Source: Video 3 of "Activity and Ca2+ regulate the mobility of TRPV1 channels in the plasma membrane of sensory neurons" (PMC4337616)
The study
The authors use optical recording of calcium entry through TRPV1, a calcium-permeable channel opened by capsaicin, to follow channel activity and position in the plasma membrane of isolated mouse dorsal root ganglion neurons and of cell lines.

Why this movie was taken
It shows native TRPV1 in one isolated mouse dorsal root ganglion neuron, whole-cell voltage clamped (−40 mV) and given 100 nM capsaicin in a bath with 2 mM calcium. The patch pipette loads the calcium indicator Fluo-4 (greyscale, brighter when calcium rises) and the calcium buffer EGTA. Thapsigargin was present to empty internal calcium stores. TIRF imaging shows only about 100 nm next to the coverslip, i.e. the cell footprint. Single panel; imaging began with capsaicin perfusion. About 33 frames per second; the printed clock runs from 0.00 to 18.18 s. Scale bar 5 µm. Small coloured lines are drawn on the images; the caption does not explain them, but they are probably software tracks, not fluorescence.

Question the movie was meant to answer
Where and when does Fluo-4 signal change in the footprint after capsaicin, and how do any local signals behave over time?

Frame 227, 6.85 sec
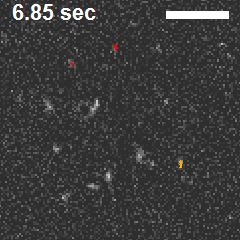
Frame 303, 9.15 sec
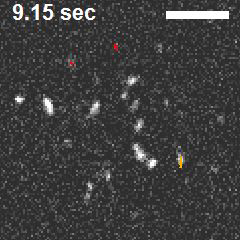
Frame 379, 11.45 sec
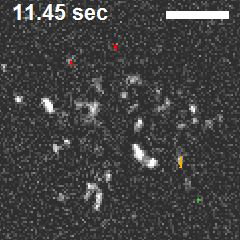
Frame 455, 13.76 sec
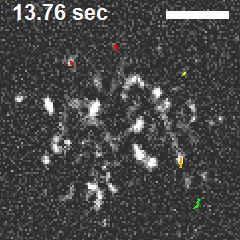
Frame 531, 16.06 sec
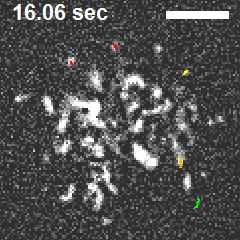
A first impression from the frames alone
A micrometre-scale streak switches off and on as a unit, with nearly two seconds of low activity between. Seen: the streak loses about three-quarters of its signal within about 0.1 s near 9.6 s, stays weak, and recovers over about 0.1 s at 11.45-11.52 s in the same place. An earlier low period ran from about 7.5 to 8.5 s. Neighbours stay lit, so focus or dye did not change globally. Inference: independent channels along the streak would seldom close together, so this favours one dominant source, coupled gating, or a shared local regulator such as calcium-calmodulin or lipid. Recovery shows the low state is reversible within seconds.

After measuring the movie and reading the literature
A short streak dims and brightens as one
A roughly one-micrometre bright streak under one sensory neuron dims and brightens along its whole length at once, most simply because one dominant calcium entry point opens and closes and its calcium fills a thin tube-like process, though the cause was not tested.

What was not and cannot be tested comes first: channels are unlabelled in this neuron, there is no membrane dye, and calmodulin and lipids were not disturbed. The cause of the blinking is inference.

What is seen is one streak, about 1 µm long, in one cell. Its two ends share 8 of 8 transitions between 6.7 and 11.5 s, within one 60 ms sample in the four that were fitted. At 9.63 s it falls by 78 levels in two samples, against 25 at most in 300 boxes outside the cell, while other lit pixels rise slightly. The low state is partial, about half of the high level. The 11.45 s rise is no simple return: it covers about three times the area and lights new arms. The left arm had not responded to the drop; the lower one dipped slightly.

One dominant source whose calcium fills a narrow process fits best, about 70%. The opening and closing maps agree at 0.79. One tube in Video 5, about 2.7 µm along the line measured, has ends crossing together in 5 of 5 transitions, including going dark and returning. Video 1 shows a spot dipping and recovering repeatedly. The paper names tube-like structures in this very video.

Several measurements weaken the idea. Shared switching is not the rule: 37 of 78 end-events in elongated regions of Video 3 are shared, drops 7 of 19, and in Video 5, 24 of 48 and 5 of 16. These exceed shuffled ends (4-11%) but most drops stay local, although the masks may join separate tubes. A second long tube in Video 5 has staggered ends. Burst peaks range from 47 to 107, and small fluctuations within the high plateau are not shared by the ends (-0.17). More than one source is therefore a fair rival, about 13%.

Simultaneous ends do not show coupled channels, because spread from one source predicts the same. Coupled gating and calmodulin or lipid control stay open at about 6% and 4%. A patch 2.4 µm away brightened during the drop, in 1 of 8 transitions.

The source paper already reports two-state sparklets with long closures, argues for one channel per spot from other cells, and describes the tubes. It does not plot this streak. The dose-response supplement was opened for this check and adds nothing. What remains new is a descriptive detail about one streak, so I score it low.

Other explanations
1. Two or more independent sources at the site, one dominating the steps: about 13%. For: low state at about 40-60% of high, unequal burst peaks, plateau fluctuations not shared by the ends, larger 11.45 s rise. Against: 8 of 8 steps shared.
2. Several channels with coupled gating: about 6%. For: shared steps. Against: spread from one source predicts the same; authors find one tetramer per spot, but in fixed transfected HEK cells. Not testable here.
3. Local calcium-calmodulin or lipid shutdown: about 4%. For: low period follows calcium entry. Against: brief early closings at the same place look alike; rise exceeds the old level. No perturbation.
4. Local membrane lift: about 4%. For: no membrane dye; irregular adhesion noted by authors. Against: steps within 1-2 samples, both directions.
5. Source hopping to a patch about 2.4 µm above: about 3%. For: patch brightens at 9.60±0.02 s as the streak drops. Against: it flickered before, fades without the streak returning, and this is 1 of the 8 transitions; within-plateau correlation with the core is +0.40, not negative.
6. Noise, duplicated frames, overlay, bleaching or focus: about 0% for the drop.

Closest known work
PMC4337616 (source; opened): same cell, two-state sparklets with long closures, tubes filling with calcium. What is left: tracing this streak and showing its ends step together in 8 of 8 transitions; a detail, not a new mechanism. PMC4360655 (opened, passages only): CaV1.2 clusters gate cooperatively through calcium-calmodulin, tested with a coupling model; different channel, no such test possible here. PMC6399350 (opened, passages only): calcium from TRPV1 sensed by neighbouring Orai1; no switching streaks in the passages read. PMC3974850 and PMC3279049: search abstracts only (L-type sparklets in bladder muscle; phosphoinositide-linked TRPV1 adaptation).

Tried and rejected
Global focus or dye change and noise; duplicated frames and overlay; staggered ends in the streak. Identical recovery rejected. Exchange with the upper patch: one coincidence. My own earlier claim that whole-tube switching is the rule: rejected, fewer than about half of end-events are shared and about a third or fewer of the drops. My claim of one fixed amplitude: withdrawn. Video 5 end correlations from a check: circular, replaced by a check. Videos 2 and 4 census gives 37 of 67 and 37 of 133 sites on-off-on, but without an off-cell null, so not used as evidence.

